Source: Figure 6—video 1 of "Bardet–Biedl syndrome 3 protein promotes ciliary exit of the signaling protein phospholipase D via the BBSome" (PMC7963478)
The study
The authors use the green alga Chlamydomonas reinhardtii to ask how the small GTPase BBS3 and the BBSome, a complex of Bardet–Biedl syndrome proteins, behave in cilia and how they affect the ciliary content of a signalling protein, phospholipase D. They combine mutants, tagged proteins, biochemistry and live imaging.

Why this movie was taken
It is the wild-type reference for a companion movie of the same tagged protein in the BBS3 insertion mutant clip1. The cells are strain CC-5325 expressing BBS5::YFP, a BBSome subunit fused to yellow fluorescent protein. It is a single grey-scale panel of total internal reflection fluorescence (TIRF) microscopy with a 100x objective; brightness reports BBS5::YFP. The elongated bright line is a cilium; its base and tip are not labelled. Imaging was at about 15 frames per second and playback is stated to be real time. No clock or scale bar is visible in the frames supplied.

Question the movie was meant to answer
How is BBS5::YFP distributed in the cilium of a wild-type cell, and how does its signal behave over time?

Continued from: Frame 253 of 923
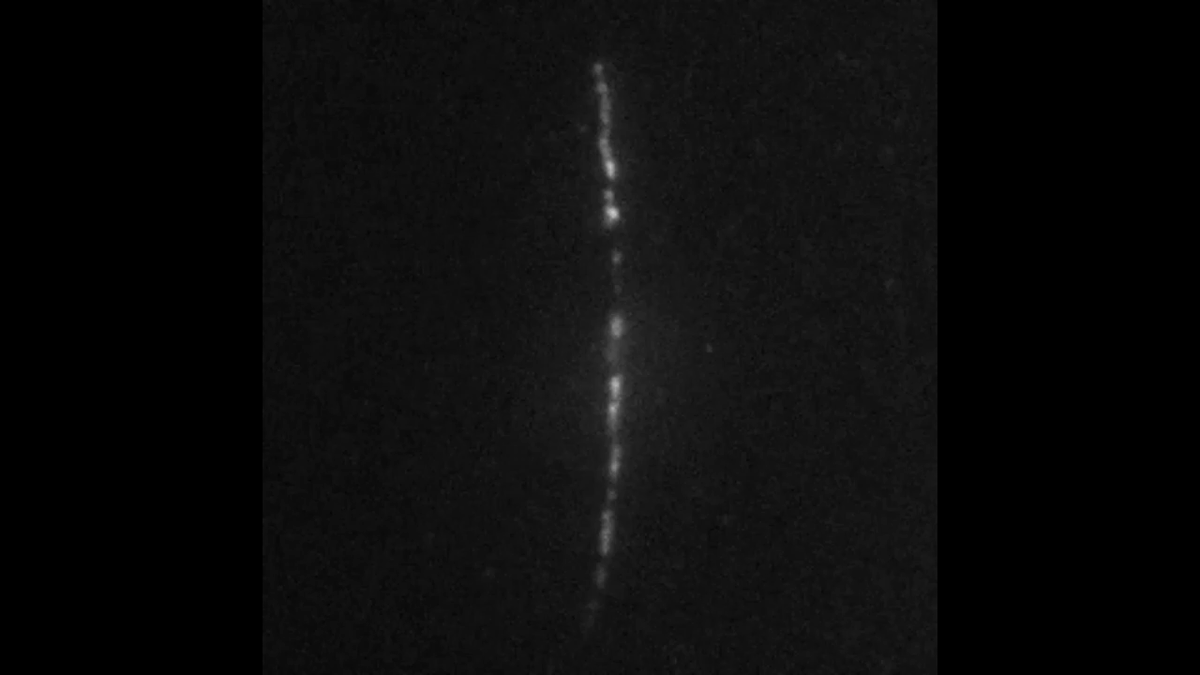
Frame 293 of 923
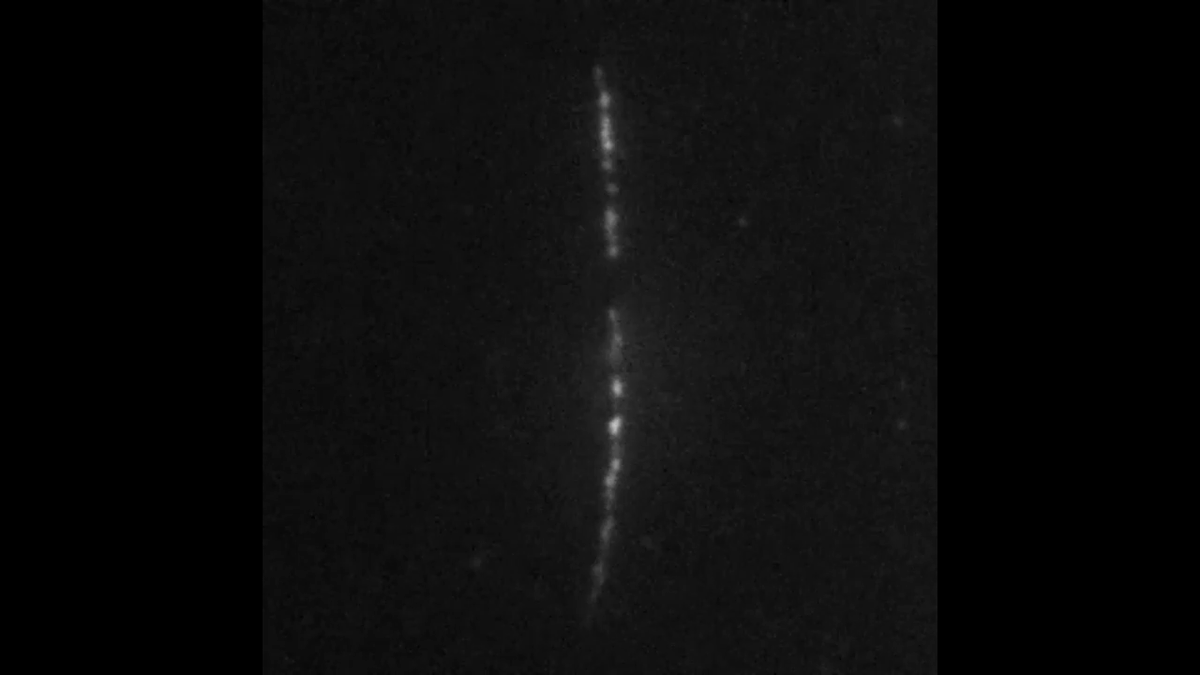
The central BBSome pools release trains repeatedly without running out, and returning trains may help refill them. One BBS5 train that had just left the centre runs outward without a resolved pause, covering about 12% of the visible length in 1.3 s. For a combined 22 µm this is about 2 µm/s, matching earlier trains. A patch behind it holds position before its leading edge shifts outward, leaving a dim gap between successive trains.

In the same cilium, a fainter BBS5 spot starts near the tip and travels inward, covering about a quarter of the visible length in 1.1 s, roughly twice as fast as the outward trains it crosses. Speed and direction both fit retrograde IFT.

On the opposite side of the midline, another fixed patch stays put and bright while two packets leave it about 0.9 s apart. A pool that feeds trains but keeps its signal is probably replenished, from the cell body, by returning BBSomes or both.

In the first cilium, bright trains bunch just short of the tip. The terminal segment vanishes between successive images and is back in under 0.2 s, which is lift from the glass rather than turnover of BBSomes.

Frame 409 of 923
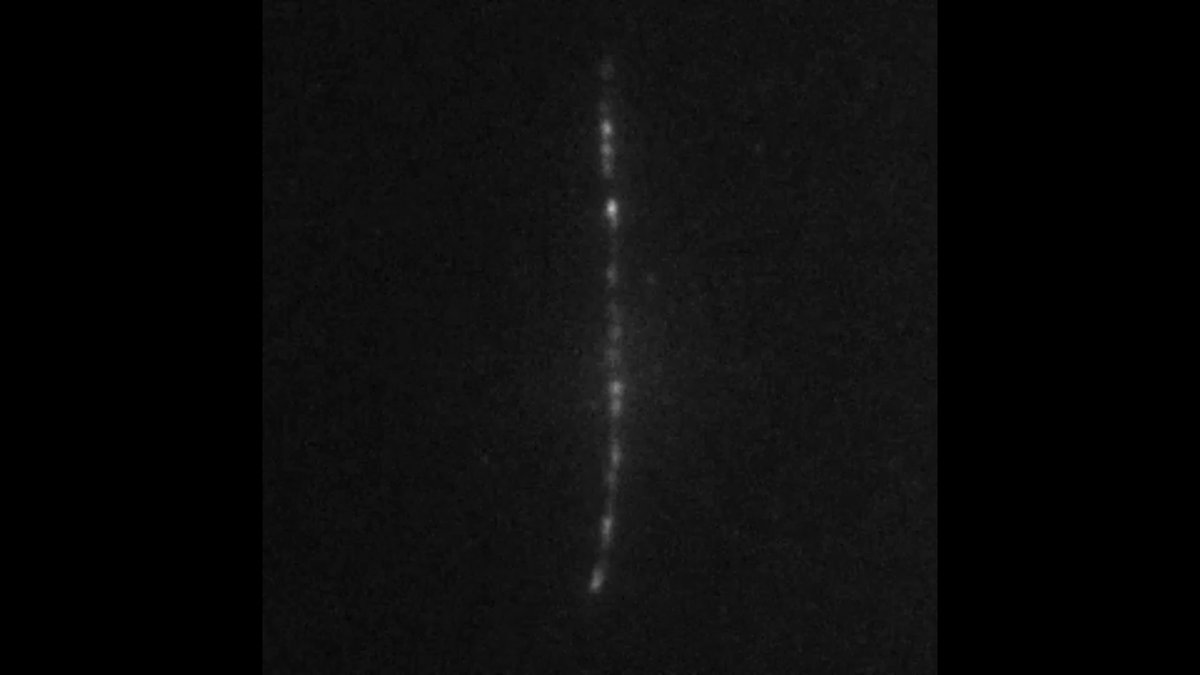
BBSomes make long, nearly uninterrupted runs through both cilia, outward from the centre and back again, as expected of processive IFT trains. In the first cilium, a BBS5 packet already clear of the centre advances about 28% of the visible length in roughly 2.5 s and brightens on the way. It reaches the tip as one faint spot, then is lost as that segment goes dark. For a combined 22 µm, that is about 2.3 µm/s. The next packet follows at about 2 µm/s, so kinesin-2 transport still fits.

Return traffic is visible in both. In the first cilium the inward spot that had set out from near the tip completes its run to the base. In the other, a spot starts near the tip, crosses an outgoing packet and reaches the central patch, covering about 30% of the visible length in 2.3 s. Both outpace the trains they meet, so dynein-driven return is probable.

Two packets in the other cilium move outward, and the leader gathers near its tip. The faint extremity beyond is no longer visible, probably because it lifted off the glass. The central patch holds position, only dimming, which supports a pool near the base. The first cilium's tip segment switches off and on abruptly several times, as intermittent contact would.

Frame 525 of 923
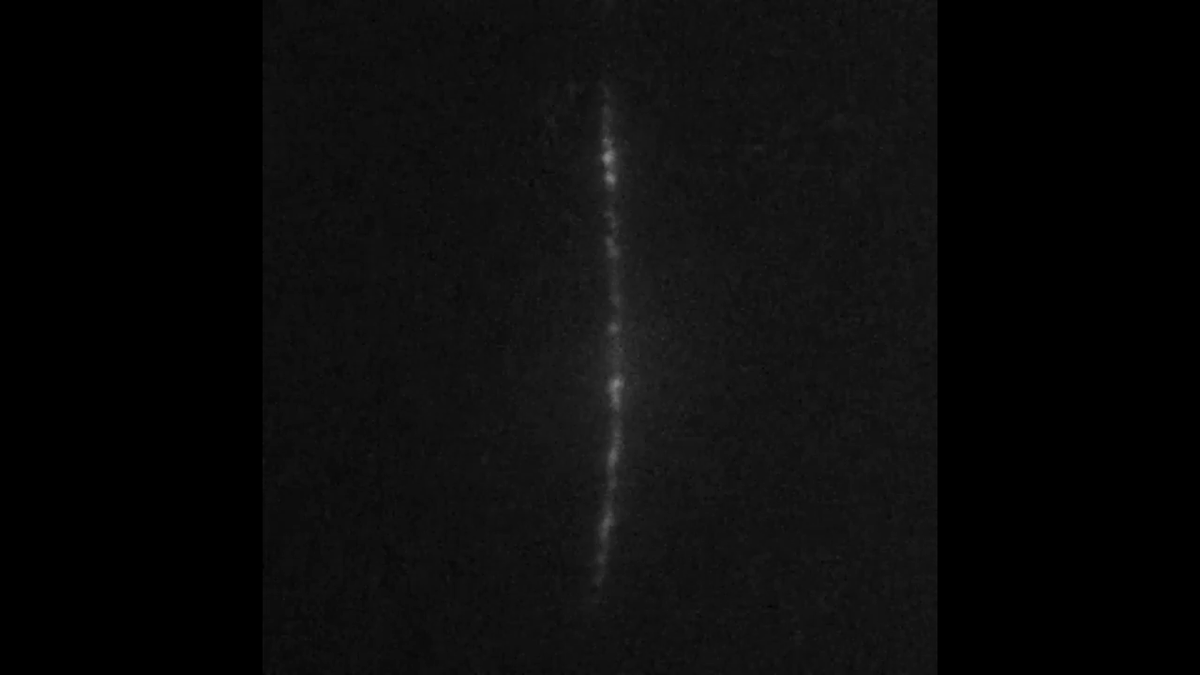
BBSome trains run out to the tip, and others set off back from it, so the cilium is cycling its BBSomes in both directions. In the first cilium, the brightest BBS5 packet advances about 20% of the visible length in roughly 2.5 s, about 1.9-2 µm/s for a combined 22 µm. It brightens most about midway, where it meets fainter signal, including a train coming inward. It then continues to the end of the visible cilium, and almost as it arrives a small spot leaves the same place and runs inward at nearly twice the speed. The returning spot need not hold the same complexes, because IFT trains are known to be taken apart and mixed at the tip for about 3 s before leaving (PMC5662288).

The two patches flanking the midline stay in place. One brightens before a train departs from it and dims afterward, as a loading site would. The other keeps its signal and even brightens for a time, while the line as a whole loses about a fifth, so it now looks brightest; renewed supply fits better than a fixed, bleaching store.

In the other cilium, compact packets give way to a more even, fainter string. The faint extremity beyond it reappears, favouring the earlier reading that the tip had lifted off the glass.

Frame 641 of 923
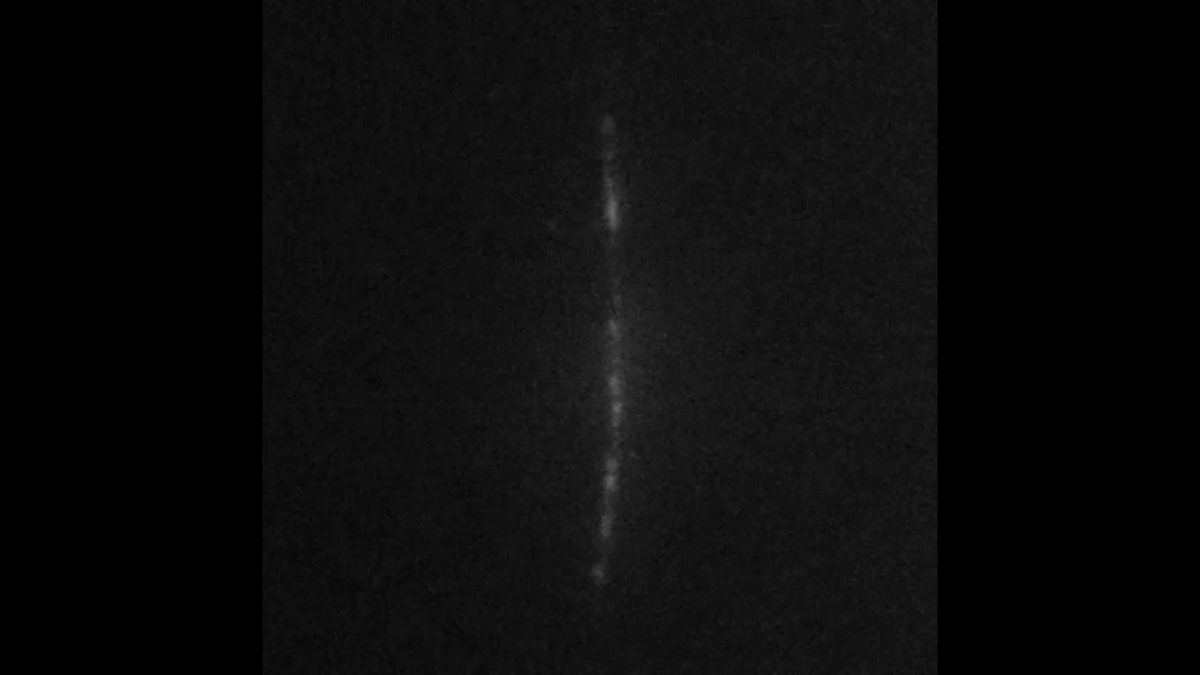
A BBSome train leaves the basal patch of the first cilium and, on its way out, meets one coming back. The BBS5 patch holds position and brightens for over a second; a compact spot then emerges from it and covers about 21% of the visible length in 2.5 s, roughly 1.9 µm/s for a combined 22 µm, again consistent with kinesin-driven IFT. A fainter patch stays behind, which fits a pool that loads trains and is only partly emptied.

Ahead, an outward train reaches the end of the part still in view, the tip segment beyond being dark. A bright spot then leaves that place and moves inward at 3.2-3.3 µm/s until it meets the new outward train, and the overlap makes the bright streak midway along the cilium. Either the train reversed there, which is rare short of the tip (PMC5662288), or an inward train emerged from the unseen segment and crossed it.

Several packets have brightened at almost this same midway place, so closer contact with the glass or local adhesion may add to the overlap. The brighter patch on the other side of the midline stays in place but dims, through release, bleaching or both. In the other cilium, one packet moves out to the end as a small terminal spot.

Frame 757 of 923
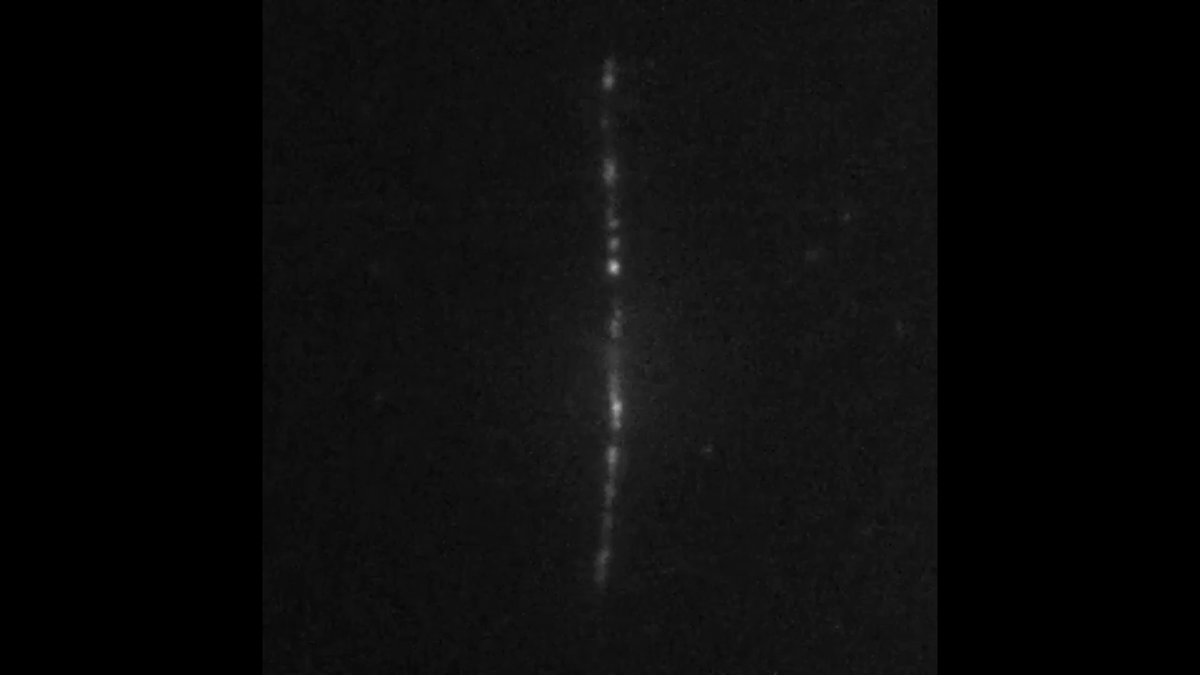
BBSome trains leave the centre in close succession and run outward, while a bright train travels back against them. In the first cilium, a BBS5 packet stays beside the midline for about 0.6 s, then covers about 11% of the visible length in 1.3-1.4 s and becomes the brightest spot. For a combined 22 µm, that is roughly 1.9 µm/s. Several trains ahead advance at a similar pace, forming a row, and three of them run on into the tip segment and bunch there, leaving a dim gap behind.

At the same time an inward BBS5 spot passes through this row from the outer part of the cilium and meets the newly launched packet about 1.3 s later, after covering over 20% of the visible length. Other, fainter inward spots precede it. They probably return BBSomes on retrograde IFT, so export toward the base runs alongside delivery to the tip.

The first cilium's missing terminal segment first returns all at once, so it most likely touched the glass again. The line first dims, then both cilia and the centre brighten together, which better focus or contact explains more simply than new BBSomes. Brightening of the central patches here therefore does not by itself show reloading, though signal persists while trains depart.

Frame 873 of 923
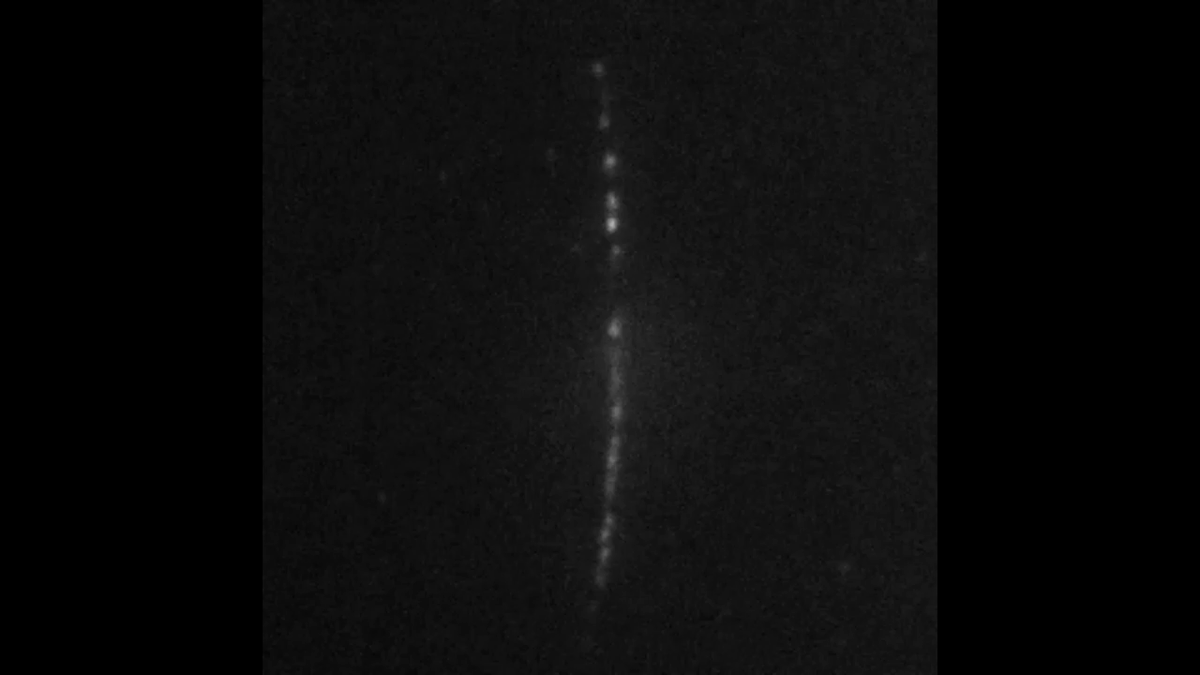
One BBSome train now stops midway along the first cilium and waits, while others pass it. The brightest BBS5 packet slows from its outward run, then stays at nearly one place for about 2.6 s. Its signal is unbroken throughout and only later do other trains close up behind it, so this is a paused train rather than several trains lighting up in turn. Another train a little ahead runs on to the tip at normal speed, so transport as a whole has not slowed. In other work, IFT trains pause when membrane glycoproteins they carry stick to the surface (PMC3679542), which probably explains this stop; closer glass contact here could still add brightness.

In the other cilium, packets keep moving outward at about 2 µm/s for a combined 22 µm.

The train that passes reaches the first cilium's tip, the tip segment lights up, and within about half a second a spot leaves it inward at nearly twice the outward speed. That is probably retrograde departure, although the known tip delay of about 3 s (PMC5662288) means it may carry BBSomes that arrived earlier. The two patches flanking the midline stay anchored despite fluctuating brightness, still favouring basal pools.

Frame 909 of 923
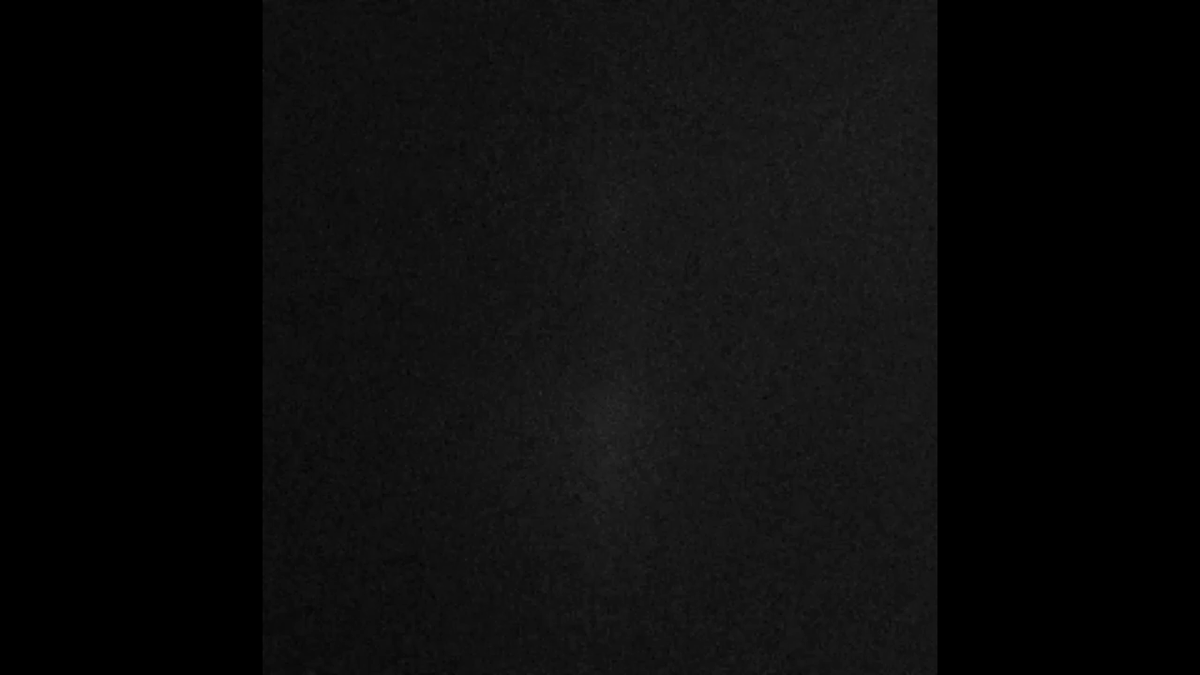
BBSome transport continues in both directions until the cilia drop out of view. On the first cilium's side of the midline, the anchored BBS5 patch stretches and a compact train separates from it. In about 0.9 s the train advances roughly 7% of the visible length, about 2 µm/s for a combined 22 µm, and meets an inward train coming from midway along the cilium. The patch stays behind, strengthening the case for a store that also launches trains. At the holding site farther out, the paused train moves on at about its former speed while others follow, so the stop was temporary and its motors still worked.

Within about 0.1 s every sharp BBSome spot disappears together. That is far faster than IFT could empty a cilium, and no bleaching trend leads up to it. Small bright specks lying off the cilia lose their sharpness at the same moment, and a blurred haze remains where the cell was, somewhat displaced toward the other cilium. A change of focus or stage height therefore fits best, though the cell may also have been disturbed; this loss says nothing about BBSome export.

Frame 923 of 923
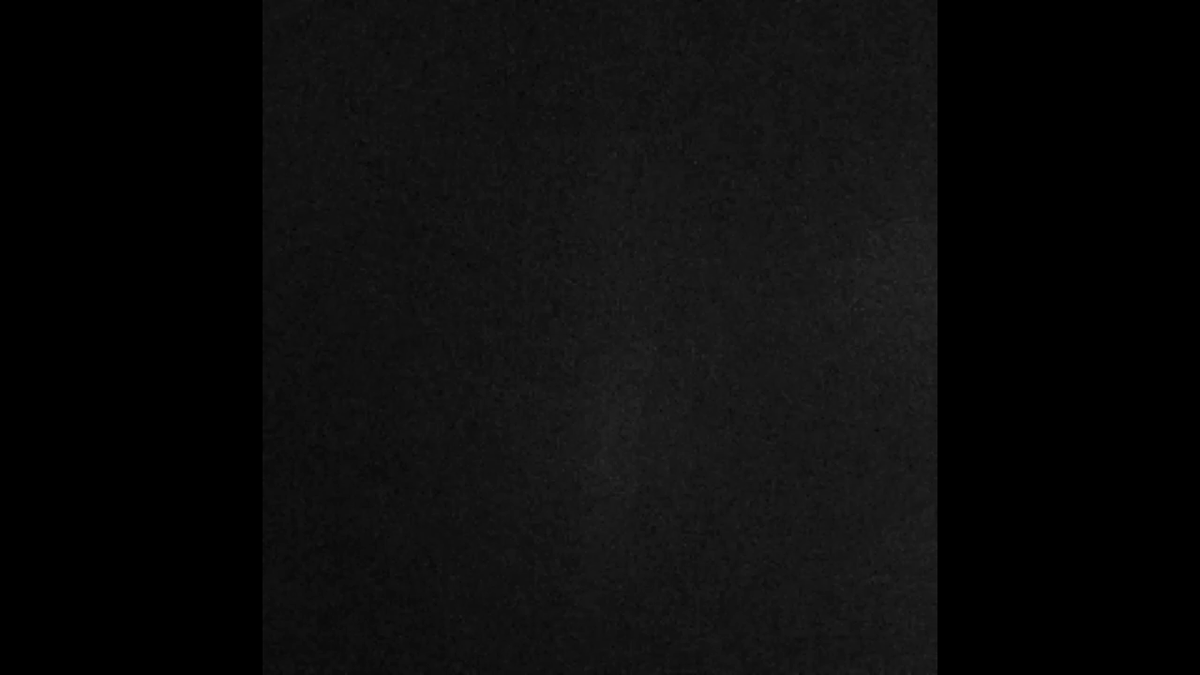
The wild-type BBSomes stay out of focus for the final 0.5 s, so nothing more can be learned here about their transport. No sharp BBS5 spot reappears, but a faint, broad streak persists along the line of both cilia, with the haze still near its middle. The cell and its cilia are therefore probably still close to where they were, and a lasting focus change explains the loss better than a cell that swam away. A second, very faint haze builds at the edge of the field, well to the side of the cilia; it is probably another out-of-focus cell.

While they were in focus, the BBSomes formed discrete trains moving outward from two anchored central patches at about 2 µm/s, if the line is two cilia totalling 22 µm, with fainter trains returning inward nearly twice as fast. That supports bidirectional, IFT-linked transport of BBSomes in the wild type. The basal identity of the patches and the exact speeds remain unproven without a marker or scale.

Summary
The BBSome is a cargo adaptor known to ride intraflagellar transport (IFT) trains, and it helps clear phospholipase D from *Chlamydomonas* cilia. Here, BBS5::YFP lies along the visible line as discrete clusters (0 s). By about 3 s clusters move outward on both sides of a hazy midpoint, so the line is almost certainly two cilia end to end, with the cell body above the middle. From 4 to 30 s, packets leave two anchored patches flanking the midline and run toward the tips at about 2 µm/s, if the pair spans 22 µm. Fainter trains cross them inward at nearly twice that speed, some from tip to base. At about 26 s one train stops midway along a cilium for 2.6 s, then moves on. The tip segments switch off and on abruptly, as if lifting from the glass. The line loses over half its signal by 21 s, then partly recovers by 24 s as focus or contact improves, so bleaching is not the only cause. At about 30 s all sharp signal vanishes within 0.1 s, probably a focus change. These times assume about 30 file frames per second, because companion movies store each camera image twice.

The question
The movie answers it. Wild-type BBS5::YFP is distributed along the cilia in unequal clusters rather than evenly (frames 1, 71, 253). Its signal changes because clusters travel outward from anchored patches, return inward, cross, bunch and occasionally pause (frames 13-27, 253-409, 495-509, 607-641, 791-869). Outward and inward speeds resemble those measured for another BBSome subunit in *Chlamydomonas*, 1.98 and 3.21 µm/s (PMC5703605), which supports BBSome cycling on IFT trains. The movie does not label the ciliary bases or give a scale, so the exact speeds are assumed. It also shows no IFT protein or phospholipase D, and any BBS3 effect requires the clip1 comparison.

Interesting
1. Two patches near the midline stay anchored, about 2-3 µm apart on the assumed scale, while trains leave them; one brightens before a departure and dims after it (frames 461-521, 545-581). They could be loading pools, or places where each cilium enters the TIRF layer. Moderately sure. Co-image a transition-zone marker, then bleach one patch and measure its recovery and later departures.

2. One train stops midway along a cilium for about 2.6 s while another just ahead runs on (frames 791-869), at a place where many trains brighten. It is probably held by adhesion of its membrane cargo to the glass, though close contact may explain the brightening of the others. Moderately sure. Image an IFT protein with BBS5; if the train is held, both should stop together, and lowering calcium should shorten the stop.

3. Inward BBS5 trains look fainter than outward ones, and one sets off from where an outward train had just arrived, short of the dark tip segment (frames 607-641). BBSomes may be divided among smaller trains for return, or some may travel back off the trains. Low confidence. Make calibrated two-colour kymographs with an IFT protein and compare BBS5 per train in each direction.

